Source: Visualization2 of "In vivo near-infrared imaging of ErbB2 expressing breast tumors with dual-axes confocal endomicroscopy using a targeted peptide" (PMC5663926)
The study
The authors label a short peptide designed to bind ErbB2 (HER2) with the near-infrared dye IRDye800CW, inject it into the tail vein of anaesthetised nude mice carrying subcutaneous human breast tumours, and image the tumours with a handheld confocal endomicroscope.

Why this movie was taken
It is the real-time horizontal-plane (XY) example. The skin over the tumour was dissected away and the 5.5 mm tip placed on it with a drop of saline, about 1 hour after injection. The tumour is probably BT474 (ErbB2-positive) and the peptide probably the targeted one (KSP*-IR800), not the scrambled control; the movie caption does not say. Red is near-infrared fluorescence (785 nm excitation). Single panel, no scale bar or clock. Stated field 1000 × 1000 µm, lateral resolution 2 µm, axial 5 µm, collected at 5 frames per second; playback speed is not given. Horizontal series were also used to build 3D volumes; whether depth changes during this movie is not stated.

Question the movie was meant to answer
Where is peptide fluorescence found in horizontal optical sections of the living tumour, and at what level of detail can it be seen?

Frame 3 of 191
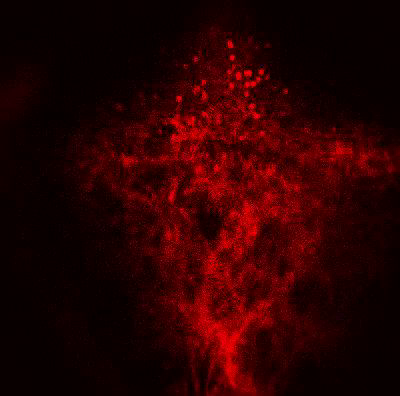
The tissue is a living human breast tumour grown under a mouse's skin, fed by host vessels and threaded with host stroma. If it is BT474, as is probable, its cells carry abundant ErbB2, a growth-signalling receptor in the plasma membrane. An injected peptide reaches those cells by leaving permeable tumour capillaries and diffusing between cells. Small peptides carrying this dye are excreted mainly by the kidneys, but an hour is not long enough to leave only bound signal: in a brain-tumour model, a non-binding version still gave about half the tumour contrast of the targeted one at one hour (PMC8210614). The movie asks where the peptide lies within thin optical sections of the tumour.

The peptide has already spread into the tissue, but unevenly. Separate bright bodies, mostly about 12–18 µm across and therefore cell-sized, cluster at one margin; they could be strongly labelled tumour cells, or host phagocytes that took up dye. They merge into a patchy, denser mesh, and a forked bright strand at the opposite end is probably stroma or a vessel-associated tract. In vertical views from the same study, such bodies form the outermost layer of a domed surface, so the margin here is probably where the section leaves the tumour, and the dark beyond it is not unlabelled tissue. That superficial layer could be capsule or connective tissue rather than tumour proper. A dark gap some 50–90 µm long may be a vessel lumen, fat or poorly perfused tissue. No clear membrane rims are seen, so this frame alone cannot establish ErbB2 binding.

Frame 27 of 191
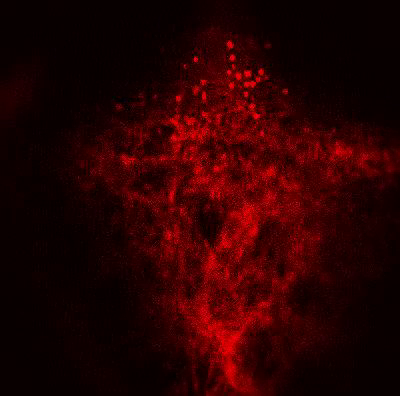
The tumour holds its peptide in the same places through this interval, so no uptake, washout or cell movement is visible. The separate cell-sized bodies at the margin keep their positions and spacing, and the mesh, the peptide-poor gap and the forked strand persist with only frame-to-frame flicker. If these are successive acquired frames, that covers about five seconds.

This stability tells us something about the bright bodies. A small free peptide should spread about 10 µm through interstitial fluid within a second or so, so spots that stay compact suggest peptide bound to or enclosed within cells. Retention alone cannot separate ErbB2 binding from uptake by phagocytes. The bodies are also not being carried along in blood, while the gap could still be a vessel whose unlabelled blood gives no signal. Because the same structures stay in a section about 5 µm thick, the imaging depth has probably not changed appreciably.

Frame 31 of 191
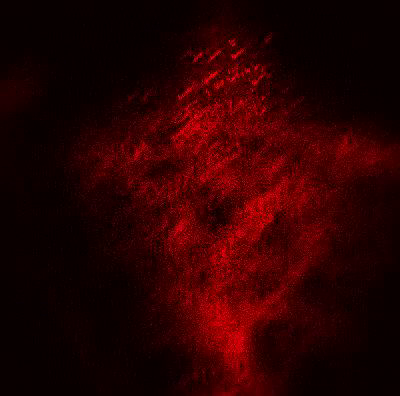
The tumour has abruptly moved as one piece relative to the endomicroscope tip. Its cells and stroma held their places until just before this frame, then the compact bodies became parallel oblique streaks about 30–40 µm long, with the mesh smeared along the same axis. Tumour cells typically crawl at around a micrometre per minute and even fast leukocytes at only some ten, while blood flow would move only the contents of vessels, so a shared jolt means the tissue or the tip moved during the scan. A slip of the handheld tip, a deliberate reposition or a gasp of the anaesthetised mouse would all look like this. Ordinary breathing fits poorly, because no displacement was detectable through the preceding five seconds or so (if frames are successive).

The broader, blurred forked strand and partly filled gap are therefore not evidence of peptide spreading or a vessel constricting. If the same pattern sharpens again in its old place, the displacement was temporary; a shifted or new pattern would mean that the tip has settled elsewhere or at another depth.

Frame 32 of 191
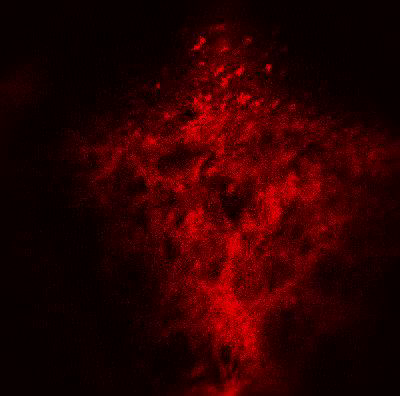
The tumour has nearly come to rest about 75 µm from where it lay before the jolt, and the endomicroscope again resolves its cells. Within one frame (about 0.2 s if frames are successive), the oblique streaks at the margin have become compact, cell-sized bodies. The peptide-poor gaps have regained their edges, and the forked strand has narrowed to a distinct stem and branches. Bodies, gaps and stem shifted together along the streak axis, as expected of tissue carried as a block rather than cells or peptide moving individually.

Because the same fork and gaps can be matched to their earlier positions, the tip is still over the same region at a similar depth, though a change of several micrometres is possible. The brighter bodies and strand therefore need not mean new peptide binding, since motion had spread their signal. The tissue has not sprung back, which favours a slip or reposition of the tip over one cycle of a breath. The peptide's survival in discrete spots supports its being held by cells or matrix, without identifying ErbB2 as the anchor.

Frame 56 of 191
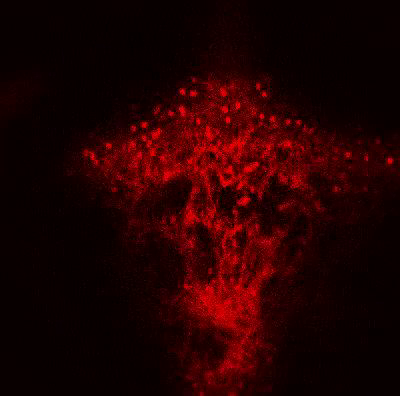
The tumour's layers pass through the optical section in two directions, first one way and then the other, so the steady depth inferred earlier no longer holds. In the first step, within two frames, the mesh became hazier, its oval gap shrank to a rounder profile and the marginal bodies moved outward. That plane held for about a second (if frames are successive). The section then returned toward the earlier mesh and went on past it in a series of steps, as strands roughly 15–25 µm wide appeared around gaps up to about 100 µm long. Tissue cannot be rebuilt in seconds, and once the strands had appeared they stayed anchored sideways, so depth change accounts for most of this.

In vertical views from the same study, separate bodies lie outermost and a hazier layer beneath. By that guide the section went deeper and then shallower, and the body-rich edge has now moved about 100 µm inward. More separate bodies line the margin, and larger elongated ones lie among the central strands, where the strands are breaking up as the section moves on. These are probably peptide-loaded cells newly in section, not fresh uptake. The strands look like stromal septa or vessel-associated tracts, around spaces that could be fat cells, lumens or unlabelled tumour nests.

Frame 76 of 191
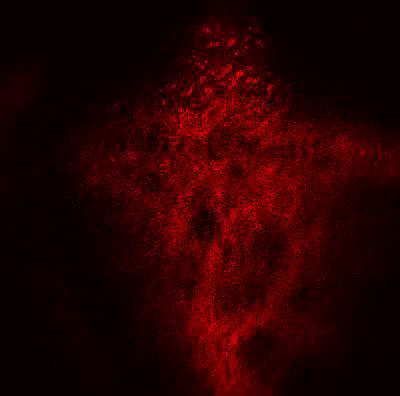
The tumour's layers pass through the optical section in one direction and then in reverse, and the tissue is also carried sideways. At first the cell-rich zone spread inward from the margin, small bodies also appeared at the opposite end, and the lit area contracted. Then the section retraced its path: the planes seen just before return one by one, closely matched, ending with the same mesh and forked strand as at the start of the movie. Partway back, cells and stroma smeared obliquely and settled nearly 60 µm away, opposite in direction to the first jolt.

This ordered retracing, over about three seconds if frames are successive, establishes that depth change dominates. Matched planes return at nearly their earlier brightness, so the peptide neither arrived nor left while they were out of view. In vertical views from the same study, separate bodies form the outermost layer. By that guide the section first rose toward the surface and then sank, through cells, then strands around peptide-poor spaces, then a denser, probably fibrous mesh. A stepped focus, drift of the handheld tip or mouse movement could each cause it. The bodies are now drawn out by renewed oblique motion, so their blur and the dimmer mesh are not evidence of peptide loss.

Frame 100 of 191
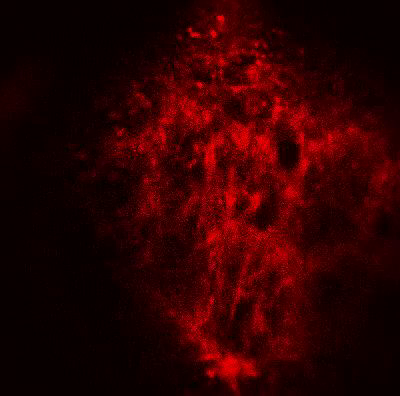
The tumour is carried sideways past the tip in repeated pushes, first while the section sinks into a dim, hazy layer and then as it rises into a more fibrous-looking, peptide-rich one. After settling from one push back along the axis, the tissue made at least four oblique moves the other way, each smearing the cells and then letting them sharpen. They came about four frames apart (0.8 s if frames are successive) and together carried the tissue roughly 300 µm. It did not spring back between them. Breathing would normally carry tissue out and back, so a tip being dragged or repositioned, or tissue slipping under it, fits better, although breaths could help release each slip.

Meanwhile most separate bodies left the section and the mesh dimmed, as expected of a deeper layer. Strands then enclosed several rounded spaces roughly 40–60 µm across, and these gave way to lengthwise bundles about 10–20 µm wide, with one flanking gap about 50 × 90 µm. The bundles are probably collagenous septa or vessel-associated stroma, and the spaces could be fat cells or vessel lumens. The brighter strands and the knot about 100 µm wide at the far end reflect different tissue in section rather than new uptake. Such stromal signal could be peptide held outside tumour cells, so brightness alone does not map ErbB2.

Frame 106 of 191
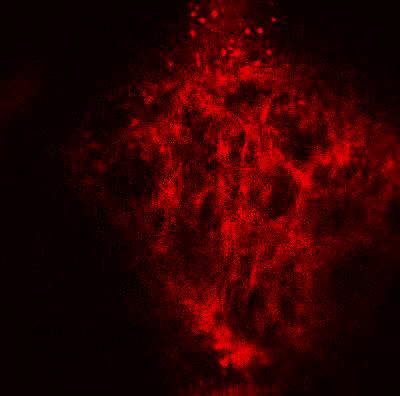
The tumour is pushed sideways again and settles with its cells and stroma displaced together. A small shift of about 10 µm came first; the tissue then held still for about half a second (if frames are successive), smeared obliquely within one frame and sharpened in the next, about 30 µm farther on. This continues the recent series of pushes in the same direction, with no return between them. It fits a tip creeping or slipping over the tissue better than a breath that carries it out and back.

The far-end knot, a thin fibre and the lower gap remain recognisable, so the section still cuts the same neighbourhood. It probably also changed depth or tilt, because the upper gap lost its oval outline to a wider dark space, and a branching strand now separates it from the lower gap. That strand is probably a stromal septum holding peptide.

At the margin, about a dozen round bodies now stand apart. They are probably labelled cells, but solid signal without rims leaves their identity, and ErbB2 binding, unresolved.

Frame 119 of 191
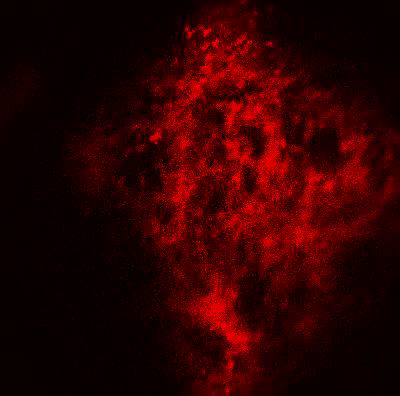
The tumour changes depth under the tip, so the section now cuts a layer with thick peptide-rich walls around sharply bounded spaces. The tissue was steady for about 1.2 s (if frames are successive), then its lengthwise bundles and branching septum faded and the gap beneath the septum filled in within about another second. Features that persisted, including the far-end knot, shifted only some 5–10 µm overall during this change, so depth or tilt explains it rather than a sideways slide.

The new central spaces measure roughly 45 × 80 and 35 × 60 µm and could be fat cells, vessel lumens or gland-like lumens. Beside them, a ring about 40 µm across briefly enclosed a 15 µm hole. Its wall is too thick for one labelled plasma membrane, so a small vessel with peptide in its wall, or a ring of cells, is more likely.

More cell-sized bodies have entered near the margin, which suggests a shallower section. They are now smeared into short oblique marks and the ring has blurred as another push begins in the familiar direction; this is motion, not peptide release.

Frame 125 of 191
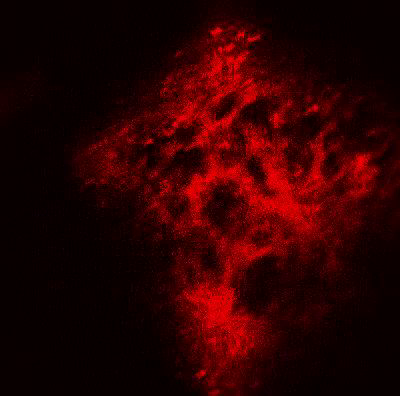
The tumour is presenting a different layer to the endomicroscope, one where peptide-rich tissue encircles a large peptide-poor space. The previous smear cleared in one frame with the same pattern intact about 30 µm farther on, confirming motion rather than peptide release. The tissue then held still briefly before the section changed abruptly. A small oval gap and the far-end knot stayed nearly in place while their surroundings changed, favouring depth or tilt over a long sideways slide. More separate bodies are in section, as in a shallower layer.

The new space is about 90 × 115 µm, with a diffuse rim 30–45 µm thick. Small bodies at its edge disappeared as it cleared, and the gap beside the knot widened. A rim this thick is more than one membrane, so it is probably stroma or several peptide-holding cells around fat, a vessel lumen or an unlabelled tumour nest. Straight strands about 10–20 µm wide look like septa.

The tissue has now smeared obliquely again, in the same direction as the earlier pushes and again without having returned first. The push recurs irregularly but always onward, which suggests the tip or tissue is creeping.

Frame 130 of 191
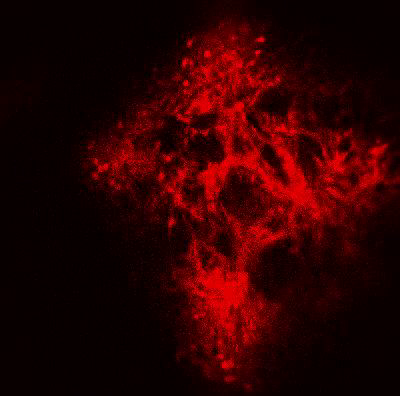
The tumour is pushed once more and settles almost at once, with the same layer still in the section. The streaks clear within one frame, the ringed space and its septa hold for about three frames, then cells and stroma smear obliquely and sharpen again. The space, the small oval gap and the knot all end roughly 50–60 µm along the jolt axis, so the tissue moved largely as a block.

The latest smears came about six and then four frames apart, or 1.2 and 0.8 s if frames are successive. Anaesthetised mice can breathe at such intervals, though the rate varies widely with anaesthetic depth (PMC10911610). However, each push ended farther along instead of returning, which a breath alone would not produce. Breathing could at most be releasing small slips of the tip over the tissue.

The rim now resolves as strands about 10–30 µm wide converging beside the space, so motion blur exaggerated its thickness earlier. This network resembles stromal septa holding peptide. Compact bodies at the margins and far end remain probable labelled cells, without visible membrane rims to indicate ErbB2 binding.

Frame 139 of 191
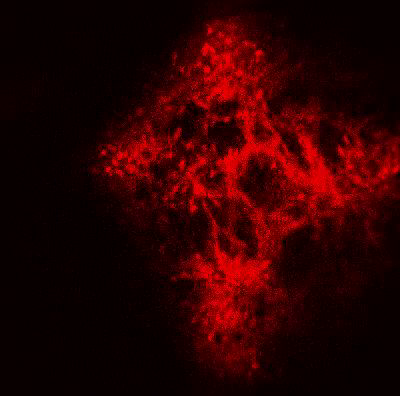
The tumour first drifts slowly through the optical section, then takes another sideways push. For about a second (if frames are successive) the strands stay in place while the large ringed space closes in from its lower side, from about 125 to 100 µm across, and a small ring and a fine straight fibre sharpen beside it. Anchored strands with changing gaps fit a few micrometres of depth drift, not peptide diffusing in. A profile that shrinks with depth suggests a rounded fat cell or an unlabelled nest with sloping walls, though an oblique vessel remains possible.

The cells and stroma then smear strongly for one frame, and the ring, strand junction and knot settle about 60 µm farther in the familiar direction. This push came about 1.7 s after the last and, like the others, has not been followed by a return, so creep or slip of the tip remains a better fit than breathing.

More compact bodies now cluster at one margin, and elongated ones, roughly 10 × 25 µm, lie between them and the space. They are probably labelled cells newly in section, tumour or stromal, still without membrane rims.

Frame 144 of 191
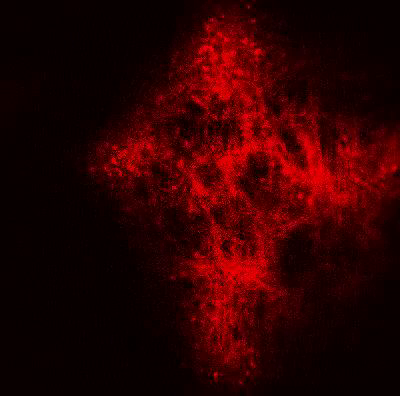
The tumour holds nearly steady for about 0.8 s (if frames are successive), then shifts abruptly in depth. At first the ringed space, septa and knot stay in place. The peptide-rich cluster at the lower end of the fine fibre broadens, and the large gap beside it becomes more enclosed, as slow drift or tilt would produce.

Within one frame the fibre then fades, the septa lose their edges and the ringed space shrinks from about 100 µm to a 60 µm dark core, while a neighbouring gap of similar size becomes rounder. The knot barely moves and the cells are not drawn into oblique streaks, so the displacement is mainly axial. A change in tip pressure, a focus step or a breath pressing the tumour toward the tip could each do this.

The grainy haze may blend two layers crossed during one scan, so it does not show peptide leaking into the gaps or any real narrowing of the ringed space.

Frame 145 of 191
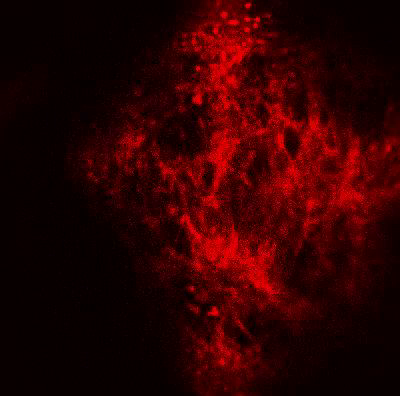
The tumour completes the abrupt shift begun one frame earlier, and the section drops back to a layer seen about five seconds before (if frames are successive). The grainy haze gives way to better-defined tissue within one frame, which supports the idea that the previous scan blended two layers. The ringed space has left the section. In its place the tissue matches the pattern that preceded the ringed space, now displaced about 135 µm, which is close to the sum of the sideways pushes since then. The jump itself is therefore essentially axial. Fewer separate bodies than in the ringed-space layer suggest that it was to a slightly greater depth.

A peptide-poor space about 40 × 75 µm with a bright, distinct wall, one of those seen before, is back in section. It could be a vessel or gland-like lumen, or fat. A tapering strand and a curved band roughly 250 µm long are probably stroma holding peptide.

At the margin, rounded bodies stand apart again and are probably labelled cells. Since whole structures vanish and return with the plane, the change is not binding, uptake or washout.

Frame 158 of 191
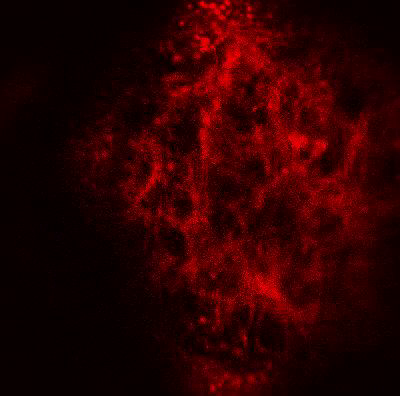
The tumour changes depth in small steps for about two seconds (if frames are successive), then jumps to another layer. During the small steps, the margin bodies and curved band stay anchored. The walled space closes in place over about a second, while an oval gap of roughly 50 × 85 µm opens beside the band, its wall becoming distinct. Opposite changes in neighbouring gaps fit depth change or tilt, not vessels constricting or peptide flooding in. The walled space is probably a fat cell or the end of an obliquely cut lumen.

Within two frames the band then breaks up, leaving a dimmer meshwork around many spaces about 40–70 µm wide. The oval gap and far-end knot remain near their places, within about 10 µm, so this is depth change with almost no sideways slide. Fewer bodies and weaker signal suggest the section is sinking. The oblique pushes have stopped while axial steps continue every four or five frames, so the two motions need not share a cause; a stepped focus, changing tip pressure or breaths could drive the steps. The mesh is probably stroma holding peptide between fat cells or unlabelled nests. Two bright bodies 30–40 µm across look too large for most single cells, so they may be clusters; nothing here identifies ErbB2 binding.

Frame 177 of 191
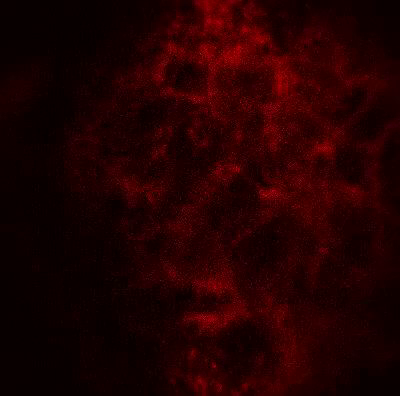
The tumour moves through the optical section in a run of small, purely axial steps, which leave the layer of separate cells for a dimmer, hazier one with larger peptide-poor spaces. The tissue first changes little; then, within about a second (if frames are successive), the meshwork gives way to a straight strand and next to an oblique tract roughly 400 µm long running in from the margin. Over the following two seconds this tract, probably a stromal septum or vessel-associated track, fades as walled spaces open around it, including one about 65 × 100 µm. Another, near the far end, loses the small bodies inside it and becomes a rimmed gap about 130 µm across, perhaps fat or an unlabelled nest.

The steps come every three to five frames with sideways shifts of only a few micrometres, and compact bodies almost vanish. Washout or bleaching would dim structures in place, whereas here they are replaced. Softer edges suggest greater depth, where scattering takes light, and vertical views from the same study likewise place separate bodies outermost above a haze that fades downward. The weaker signal therefore does not show that these cells bind less peptide.

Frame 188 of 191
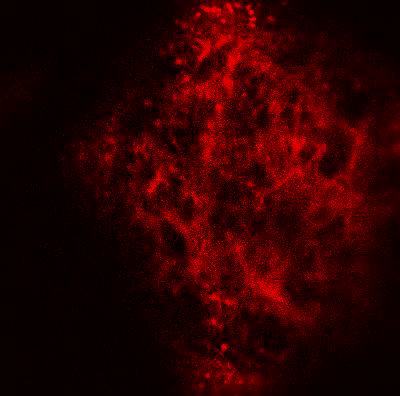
The tumour moves back through the optical section in three quick steps, and the cell-rich layer returns. The hazy layer held briefly, then gave way to the same oblique tract roughly 400 µm long that had faded about two seconds earlier (if frames are successive). Next the tract broke up beside a peptide-poor space about 200 µm across, again repeating a plane seen on the way down. Finally, mesh and small bodies replaced much of that space. Each layer held for a few frames, so the steps came roughly 0.6–0.8 s apart, whether from breaths, tip pressure or a stepped focus.

The returning planes match their earlier counterparts structure for structure, lie within about 10 µm of them and have recovered all but 1–2% of their brightness. That rules out appreciable washout or bleaching over these few seconds and shows the movement to be axial. It also supports the cell-rich layer being the shallower one.

At the margin, cell-sized bodies now include a beaded arc, probably labelled cells lining a vessel or septum. They still lack clear rims that would indicate membrane ErbB2.

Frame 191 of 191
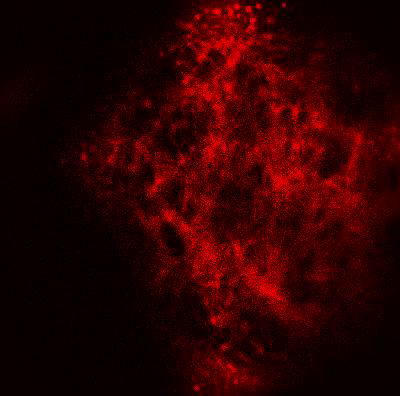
The tumour holds still for three frames, then takes another small step through the optical section in the last one, bringing in slightly more of the cell-rich layer. At the margin, round bodies become more numerous and better separated, while the oblique strand and small ring in the centre give way to a diffuse patch. The oval gap of about 50 × 80 µm, the thick far-end tract and the wall of the large gap stay nearly in place, so a slight change of depth or tilt fits better than a slide. The plane closely resembles one seen about seven seconds earlier (if frames are successive), so the section is still retracing its path upward through unchanged tissue.

The movie therefore ends with peptide in two settings: compact bodies that are probably cells, and strands that are probably stroma, around spaces it has not filled. Individual cells can be resolved, but the displayed detail is too coarse to rely on the absence of membrane rims. Without an unlabelled-peptide block or scrambled control here, ErbB2 binding remains unproven.

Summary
An injected peptide leaves tumour capillaries, diffuses between cells, and stays where it is bound, internalised or trapped. By the time of imaging, this tissue already held it in two settings: compact cell-sized bodies, and strands that are probably stroma, around spaces it had not filled. If frames were acquired successively at 5 per second, the movie covers about 38 s.

The tissue held still for the first 5–6 s, then was displaced obliquely by about 75 µm (frames 31–32). From about frame 36 its layers passed through the section in steps, typically every four frames (0.8 s): deeper, back and shallower to a cell-rich plane (about frame 62), then back through the same planes to the starting mesh (frame 75) and into a deeper, dimmer layer (about frame 91). Between frames 81 and 139 about ten oblique pushes carried the tissue some 0.5 mm in one direction, without return, while the section rose again. It then dropped back to an earlier layer (frame 145), sank to a hazy layer (frame 177) and retraced upward (frames 180–191).

Planes revisited within seconds match closely, at about 92–102% of their earlier brightness. No uptake, washout or cell migration could be identified, so the peptide distribution was probably stable and what changed was the plane.

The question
The movie answers partly. Peptide fluorescence lies in separate round bodies mostly about 12–18 µm across, clearest at the margins (frames 3, 56, 145, 191), and in strands and meshwork about 10–30 µm wide around peptide-poor spaces (frames 56, 130, 145). Vertical views from the same study show such bodies as the outermost layer over a denser, fading haze, so the margins here are probably where the section leaves a curved surface. Detail reaches single cell-sized bodies and individual septum-like strands when the tissue is still, but motion degrades it (frames 31, 125).

Membrane rims are not seen, but the displayed sampling (about 2.5 µm, with compression) could hide them, so surface labelling is neither shown nor excluded. Cell identity, stromal identity and ErbB2 binding remain unproven, because this movie has no second marker, scrambled peptide or blocking control. In another model a non-binding peptide with this dye still gave about half the targeted contrast at one hour (PMC8210614). Unknown depth and curved geometry prevent brightness from mapping receptor abundance.

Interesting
1. The bright bodies form a superficial layer. They could be ErbB2-bearing tumour cells at the tumour edge, or host phagocytes in the capsule or connective tissue exposed when the skin was removed. ErbB2 is considered resistant to endocytosis (PMC7520337), so truly filled interiors would not be the expected pattern. The layering is well supported, the identity is not. Staining matched sections for human ErbB2, the macrophage marker F4/80 and lysosomes, alongside scrambled-peptide tumours, would test this.

2. Peptide-poor spaces of about 40–130 µm have peptide-rich walls (frames 125, 145, 191). They could be fat cells, vessel lumens or tumour nests the peptide has not penetrated; the last would matter for delivery. I am confident they exist, but not what they are. A fluorescent dextran for vessels, a lipid dye and registered histology would separate these.

3. Two motions are mixed: sideways pushes that mostly accumulate in one direction, and axial steps that retrace. Breathing alone should be present throughout and return each cycle, yet the first seconds were still. Tip creep or repositioning and a stepped focus fit better, with moderate confidence; breaths might still time some steps. Recording respiration and focus position with a clamped tip would decide.

